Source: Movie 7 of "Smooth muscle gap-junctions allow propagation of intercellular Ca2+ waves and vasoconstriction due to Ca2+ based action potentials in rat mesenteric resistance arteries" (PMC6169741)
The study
The authors isolate small mesenteric artery segments from Wistar rats, load them with the calcium indicator fluo-4, and image calcium by spinning-disc confocal microscopy while measuring force, to test how calcium signals and constriction in smooth muscle relate along the vessel, and the role of gap junctions.

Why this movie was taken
It is the gap junction blocker test. The artery had its endothelium removed by rubbing and is bathed in 10 mM TEA (blocks potassium channels) and 1 µM BayK 8644 (activates L-type calcium channels). 20 µM 18β-GA, a gap junction blocker, is then added; printed labels show which drugs are present. No local stimulus is described. It is a single greyscale view of one segment, its long axis horizontal; brighter means higher calcium. The paper does not identify the small bright bodies or thin lines. Recordings were made at about 23 °C and 33–70 frames per second; this movie's frame interval, playback speed and scale are not given, and many frames are repeats.

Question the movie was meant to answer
How does calcium activity in the artery wall compare, in space and time, with and without the gap junction blocker?

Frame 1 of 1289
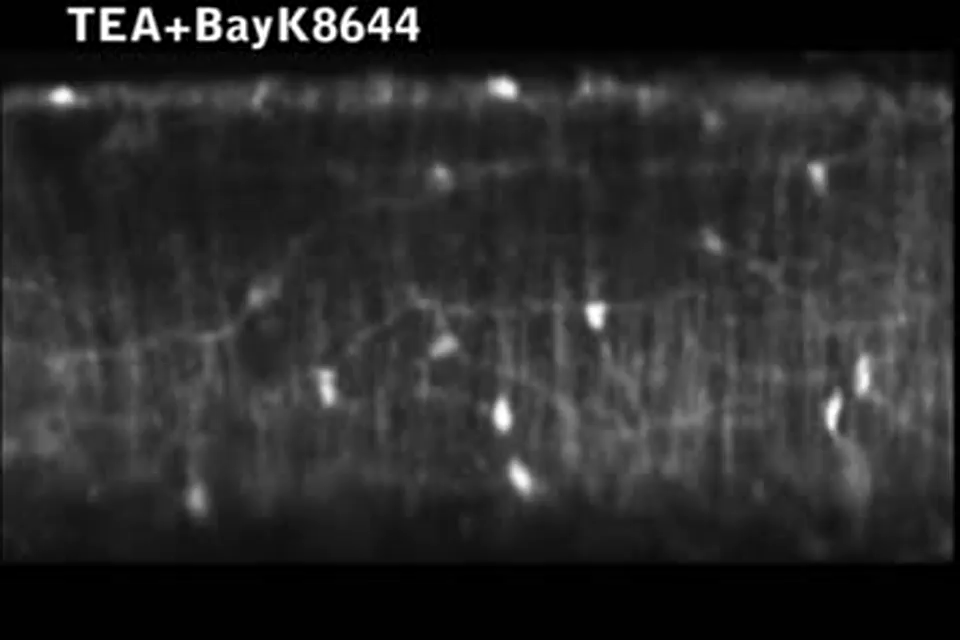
The artery wall is a sheet of smooth muscle cells wrapped around the lumen, visible here as faint narrow stripes running across the vessel's long axis. In such cells, depolarisation opens L-type calcium channels, and the calcium that enters drives myosin and constricts the vessel. Gap junctions let current pass between neighbours, so in other arteries one cell's depolarisation can recruit many. The drugs should make the muscle excitable: TEA blocks potassium channels that would restrain depolarisation, and BayK 8644 holds L-type channels open longer, favouring regenerative calcium spikes. With the endothelium rubbed away, coupling should rest mainly on junctions between the muscle cells themselves. Adding 18β-GA will test whether those junctions are what makes calcium rise together along the segment, though it can have effects beyond gap junctions.

At this moment most of the muscle appears to be at low calcium, probably between events: the stripes are dim, and only modestly brighter in some parts of the wall, which could reflect focus or dye loading as easily as calcium. The scattered bright bodies and the thin branching lines are unidentified; they may be adventitial cells and nerve fibres, and their brightness need not report muscle activity. One frame cannot show whether the muscle cells fire together.

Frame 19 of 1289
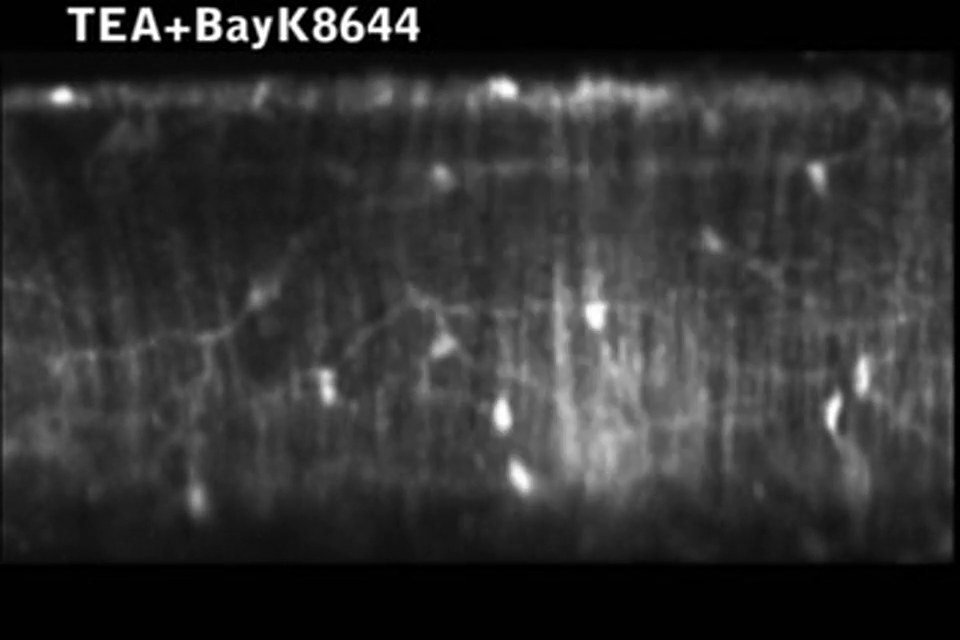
A group of neighbouring smooth muscle cells has just fired: after a quiet stretch, calcium rises abruptly in a band of adjacent stripes around the middle of the segment, while most of the muscle on either side stays near its resting level. The band also takes in the upper edge of the vessel at the same position along its length, so the rise probably involves much of the circumference. This supports the earlier reading that the muscle was between events.

The sudden onset in many cells suits a regenerative L-type calcium spike, in which one or a few cells depolarise past threshold and current through gap junctions brings their neighbours along. That is inference, since cells sharing similar excitability could also fire together. The scattered bright bodies hardly change, so they do not take part visibly. The wall has not clearly moved, as expected if force lags calcium. Whether this is a local event or the start of a wave along the vessel is still open.

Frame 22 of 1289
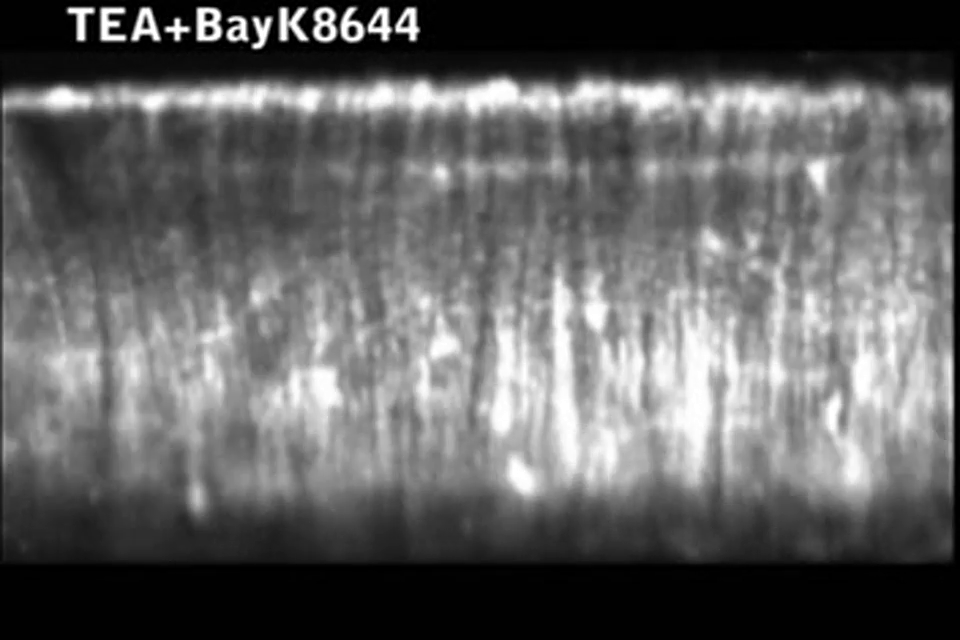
The calcium rise was not a local event: within three frames, muscle cells along the whole visible segment have joined the middle group. Stripes on both sides are now bright, and the upper edge of the wall has lit up from end to end. The middle band therefore led, and activity spread both ways or the flanks fired slightly later on their own.

Such near-simultaneous recruitment fits depolarisation passing electrically from cell to cell, with each cell opening its own L-type channels. Calcium or IP3 diffusing between cells would probably be too slow, though without a known frame interval I cannot give a speed. Gap junctions are the likely route, still untested here.

Recruitment is uneven: a few narrow stripes stay dark between bright neighbours, perhaps cells that did not fire or loaded little dye. The wall and the bright bodies have hardly shifted, so visible contraction has yet to follow the calcium.

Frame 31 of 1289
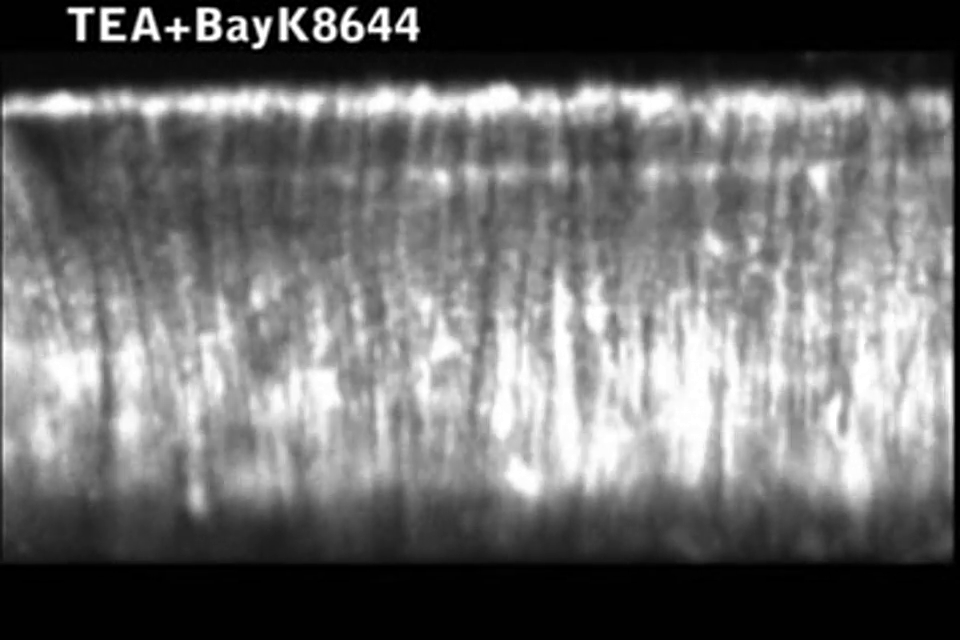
The muscle completes its first calcium wave, fires again, and the wall has begun to contract. Cells at the far left, and a thin strip at the extreme right, rise last, within about three frames of the last note, while muscle between them already slips down slightly. The first wave therefore spread outward from the middle group toward both ends, which supports cell-to-cell spread over flanks firing on their own. By the end of this interval calcium steps up again along most of the segment, including the upper wall, with the far left gaining least so far. This second, smaller rise, on top of calcium that had barely fallen, is probably another regenerative spike; BayK 8644 and blocked potassium current would favour repeated firing. The brightest stripes are near saturation, which hides part of its size.

The upper wall has moved progressively inward, carrying the thin line and nearby bodies with it, while bodies lower in the vessel hardly shift. That differential movement suggests early narrowing rather than drift, and its delay fits the time calcium needs to activate myosin through calmodulin and myosin light-chain kinase.

Several narrow stripes remain dark, so late firing is a less likely explanation for them; poor dye loading, non-firing cells or gaps between cells remain possible.

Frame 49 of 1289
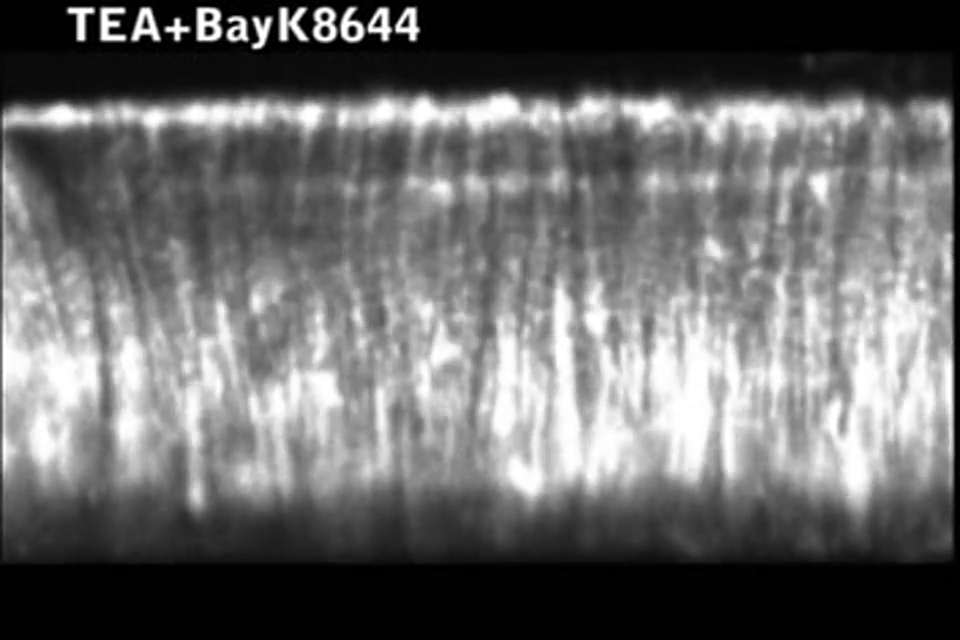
The muscle has fired a third wave while it shortens, so the high calcium is a burst of spikes rather than a flat plateau. The left end first catches up with the second rise, and calcium then slips down for several frames everywhere. Next the right half steps up together and, about three frames later, the left half follows, so this wave ran from right to left, unlike the first, which began in the middle. Calcium starts to fall again by the end of the interval. A change of leading group suggests that no single fixed pacemaker drives the segment; any group reaching threshold may recruit the rest through coupled neighbours. L-type channels held open by BayK 8644, with TEA limiting repolarisation, probably keep calcium from falling far between spikes. Saturated stripes understate each peak.

Contraction continues steadily: the upper wall and the thin line beneath it move further inward, bodies nearer the middle shift less, and the lowest bodies begin to edge the opposite way, toward the lumen. Movement converging from both sides strengthens the case for narrowing over drift. The slow movement, against the abrupt calcium rises, fits gradual myosin phosphorylation and cross-bridge cycling.

The dark stripes persist, including a conspicuous one near the left end, so those cells, if they are cells, have still not visibly joined in.

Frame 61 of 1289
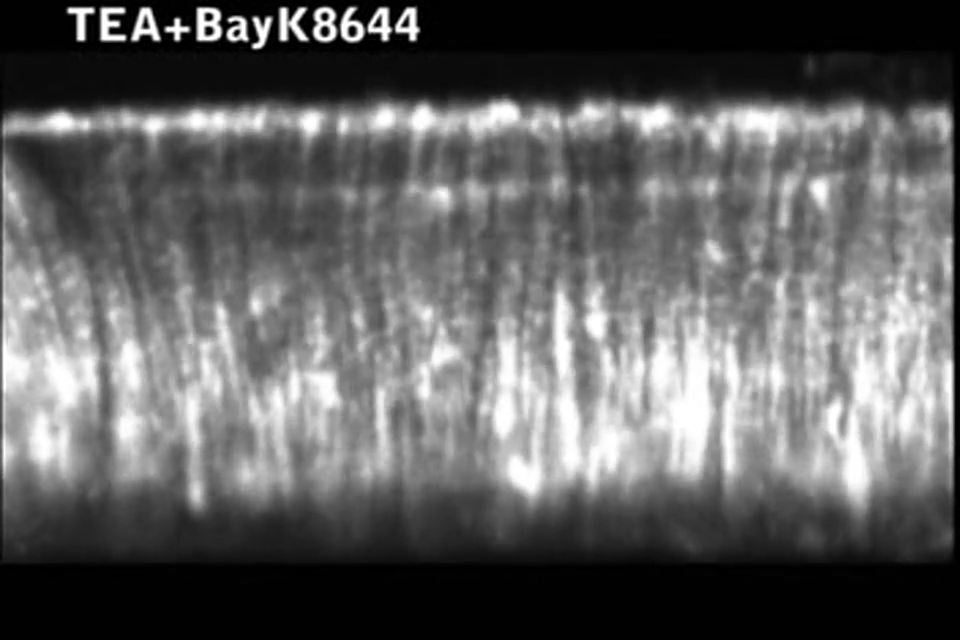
The muscle is beginning to recover: calcium is falling gently along the whole segment, and no further wave follows the burst. Stripes that had merged into broad saturated patches are dimmer and separate again, most clearly in the middle and right half, while the left end remains relatively bright. The decline is gradual and broadly shared, with no obvious front, unlike the waves that raised calcium. Probably the membrane is repolarising and L-type channels are closing or inactivating, so pumps and exchangers now outpace entry. Focus shift during narrowing could add to the dimming, but cells low in the vessel, where the wall hardly moves, dim too.

Contraction nevertheless continues at almost the same pace as before, with the upper wall and the thin line moving further inward. Shortening while calcium falls is expected, because calcium is still well above rest and myosin stays phosphorylated until its phosphatase catches up. A shared decline fits coupled cells repolarising together, but similar channel kinetics after near-synchronous firing would look the same.

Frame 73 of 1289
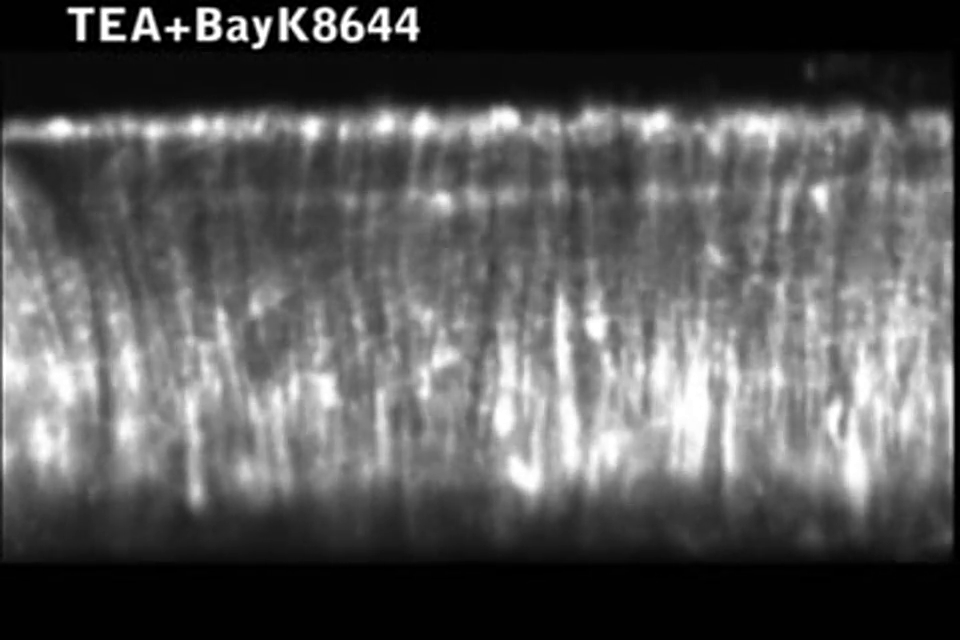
The muscle is still shortening while its calcium drains away slowly, so contraction and calcium are now clearly moving in opposite directions. Stripes along the whole segment dim a little further, and the left end, which had stayed relatively bright, now fades too. The fall is smooth, with no front and no group of cells dropping out early or firing again. Over a similar number of frames the onset recruited the entire segment, so recovery is far slower; BayK 8644 and TEA probably leave some L-type channels open, and dye unbinding and pump rate may also slow the decline.

The upper wall and the thin line under it keep moving inward together, bodies nearer the middle move less, and those low in the vessel stay put, so narrowing has not yet reached its limit. Calcium is evidently still high enough, or myosin still phosphorylated enough, to sustain cross-bridge cycling. Relaxation has not begun.

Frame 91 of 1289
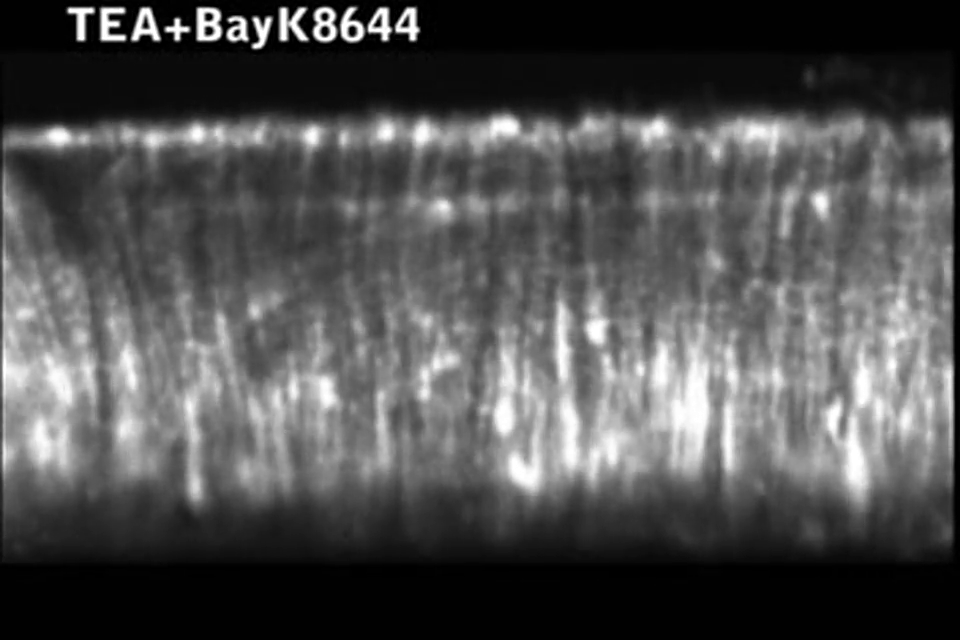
The muscle continues along the same course: calcium drains slowly while the wall keeps narrowing. Stripes along the segment dim slightly, and no group of cells fires again or drops out ahead of its neighbours. This slow tail is probably pumps and exchangers gaining only a small lead over residual entry through BayK 8644-modified L-type channels. Many stripes are still bright, so calcium has probably not returned to rest.

The upper wall and the thin line beneath it move further inward with little change in the spacing between them, while the lowest bodies creep the opposite way, toward the lumen. The two sides of the vessel are therefore converging, as narrowing requires. The inward steps are becoming smaller: the wall now moves at about three-quarters of its speed soon after the burst, which would fit a weakening calcium drive or a wall growing harder to shorten. Myosin phosphorylated earlier is probably still cycling, and there is no sign of relaxation.

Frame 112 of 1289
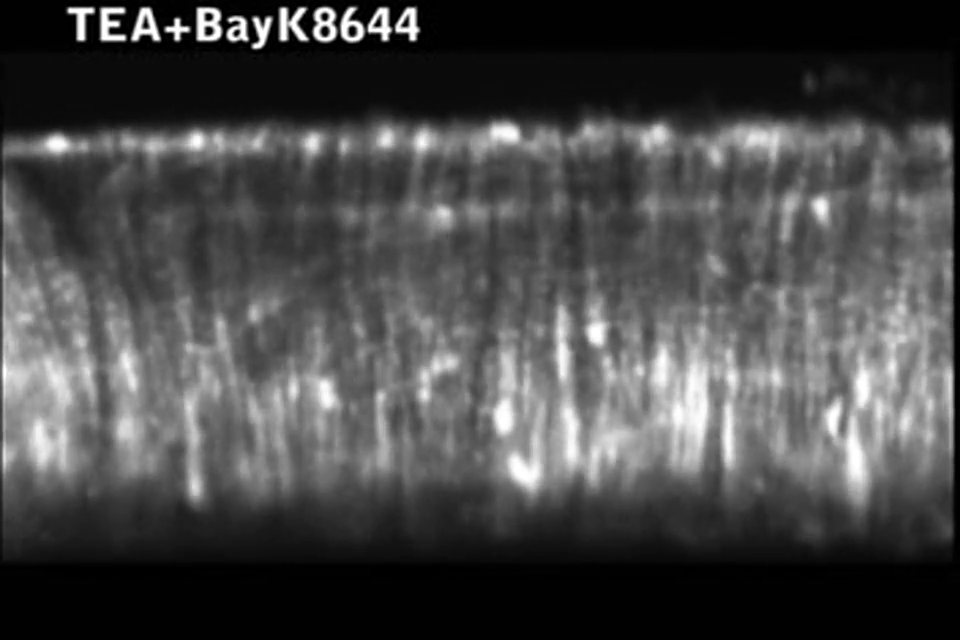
The muscle is still shortening on a falling calcium signal, now further into the slow decay that followed the burst. The stripes fade a little more along the whole segment, most plainly in the dense bright groups low in the vessel, and the upper edge dims slightly too. No cells fire again and no front crosses the wall, so calcium removal probably still only just exceeds residual L-type entry.

The upper wall and the thin line beneath it continue inward, but more slowly than in the last interval, so shortening is losing pace as calcium falls. The wall moves by similar amounts along its length, so the muscle of the whole segment appears to share the contraction. Calcium already below its peak still sustains it, probably because myosin dephosphorylates slowly or calcium remains above the level needed for relaxation.

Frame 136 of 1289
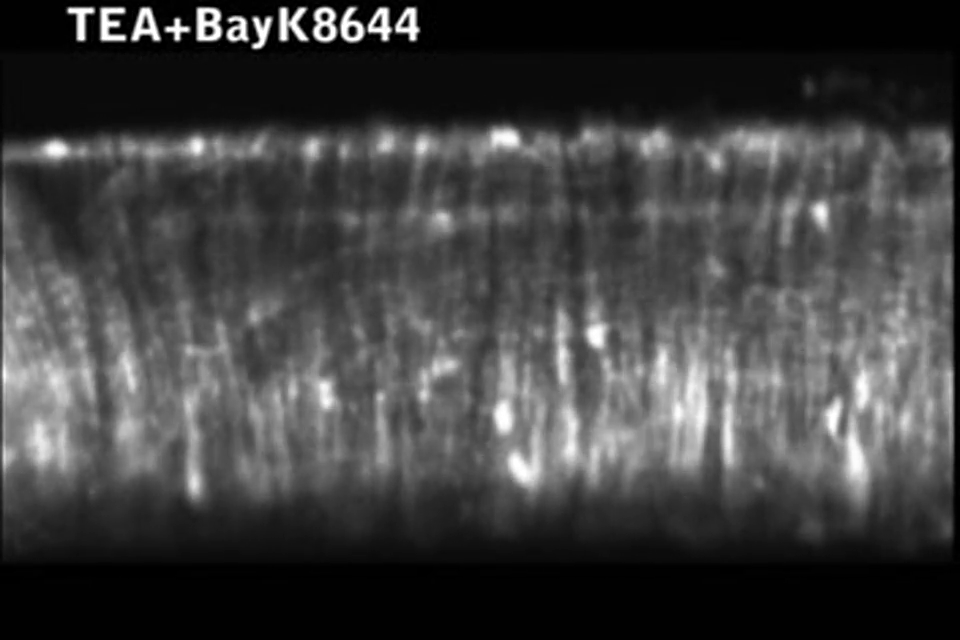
The muscle stays in the late phase of the same burst, shortening ever more slowly as calcium drains. The stripes fade slightly across the segment, most noticeably among the dense groups low in the vessel. No group fires again, and no front of recovery crosses the wall. Several of the unidentified bright bodies keep nearly the same brightness while the muscle around them dims, so the decline more likely reflects calcium removal from muscle than bleaching or a general loss of focus.

The upper wall, the thin line beneath it and nearby bodies creep inward again, at less than half their earlier speed, while most low bodies stay almost fixed and the lowest edges toward the lumen. Slowly detaching cross-bridges and phosphorylated myosin probably keep the muscle shortening. The absence of another spike since the opening burst suggests that the membrane has not regained the conditions for regenerative firing, perhaps because L-type channels remain partly inactivated or the muscle is still partly depolarised. Voltage is not measured, so this is a guess.

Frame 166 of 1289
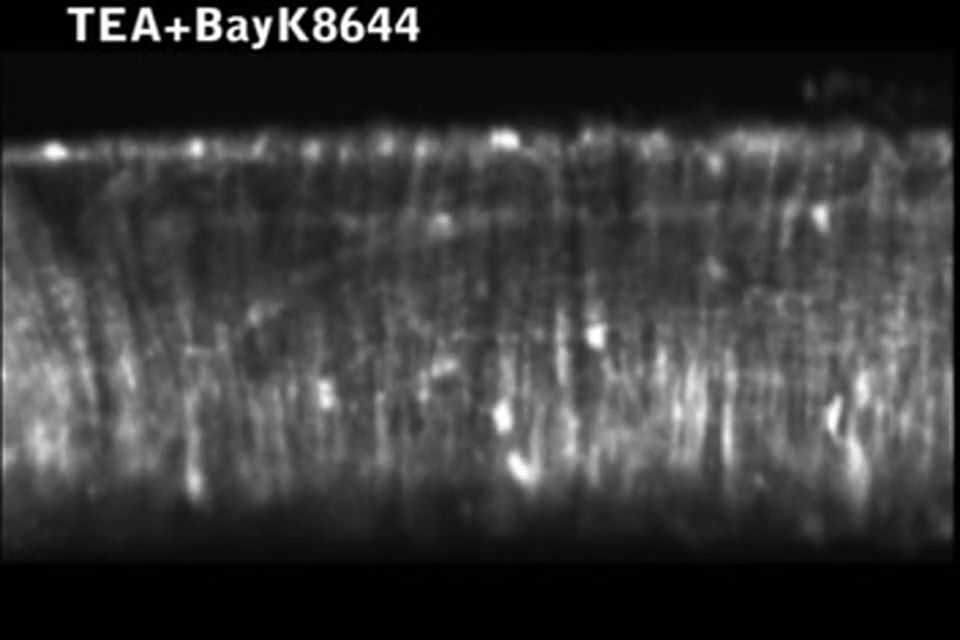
The muscle is still in the tail of its opening calcium burst, and its shortening has almost stopped. Calcium slips down a little further along the whole segment, seen as a mild dimming of the stripes in the middle and right half. No cell group flashes and no recovery front crosses the wall. Pumps and exchangers probably still outpace residual L-type entry by only a small margin.

The upper wall and nearby bodies move inward by a very small amount, most of it early in the interval, and the lowest bodies edge toward the lumen by about as little. The vessel is near its narrowest, and the muscle has not begun to relax. An oblique thin line under the upper wall is slightly clearer, so narrowing may be shifting the focal plane, and some of the dimming there could be optical.

Without the blocker, then, one burst of waves has engaged the entire segment and decayed along it together. Whether that shared behaviour needs gap junctions cannot be judged until 18β-GA is added.

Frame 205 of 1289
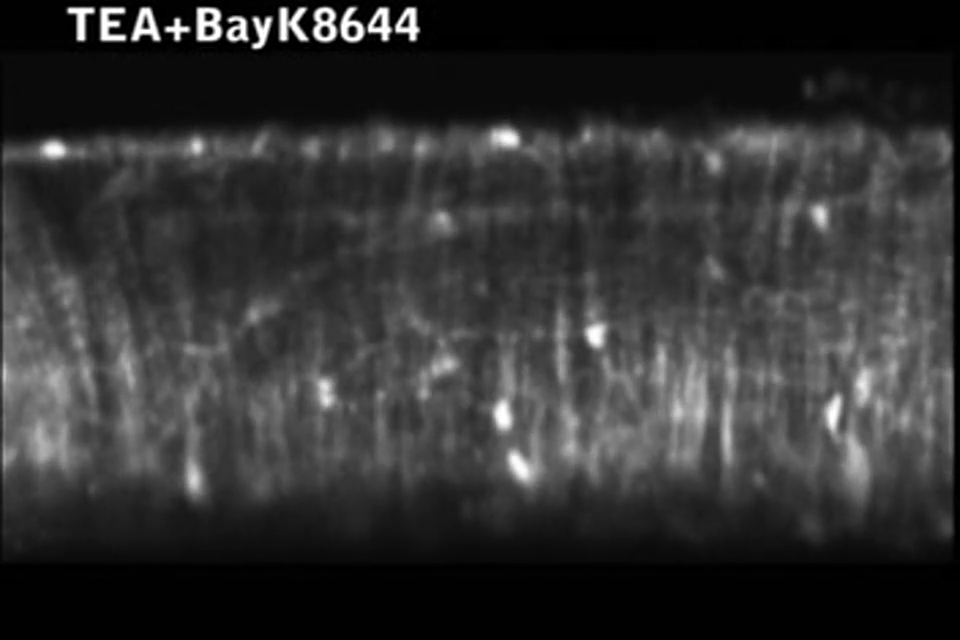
The muscle has stopped shortening and now holds the vessel at its narrowest, while calcium drains further toward rest. Stripes dim gradually along the whole segment, including the left end and the dense groups low in the vessel, with no new firing and no recovery front. The unidentified bright bodies largely keep their brightness and stand out more against the fading muscle, again pointing to calcium removal rather than bleaching.

The upper wall has stopped moving inward and, with its attached bodies, shifts outward very slightly, but low bodies shift the same way by a good part of that distance. The gap between the two sides hardly changes, so most of the shift is the vessel moving as a whole, and relaxation is not yet established. Light-chain kinase and myosin phosphatase are probably close to balance, or slowly detaching cross-bridges are holding the wall after phosphorylation has fallen. Either way, force outlasts much of the calcium signal, mirroring the delay seen at onset.

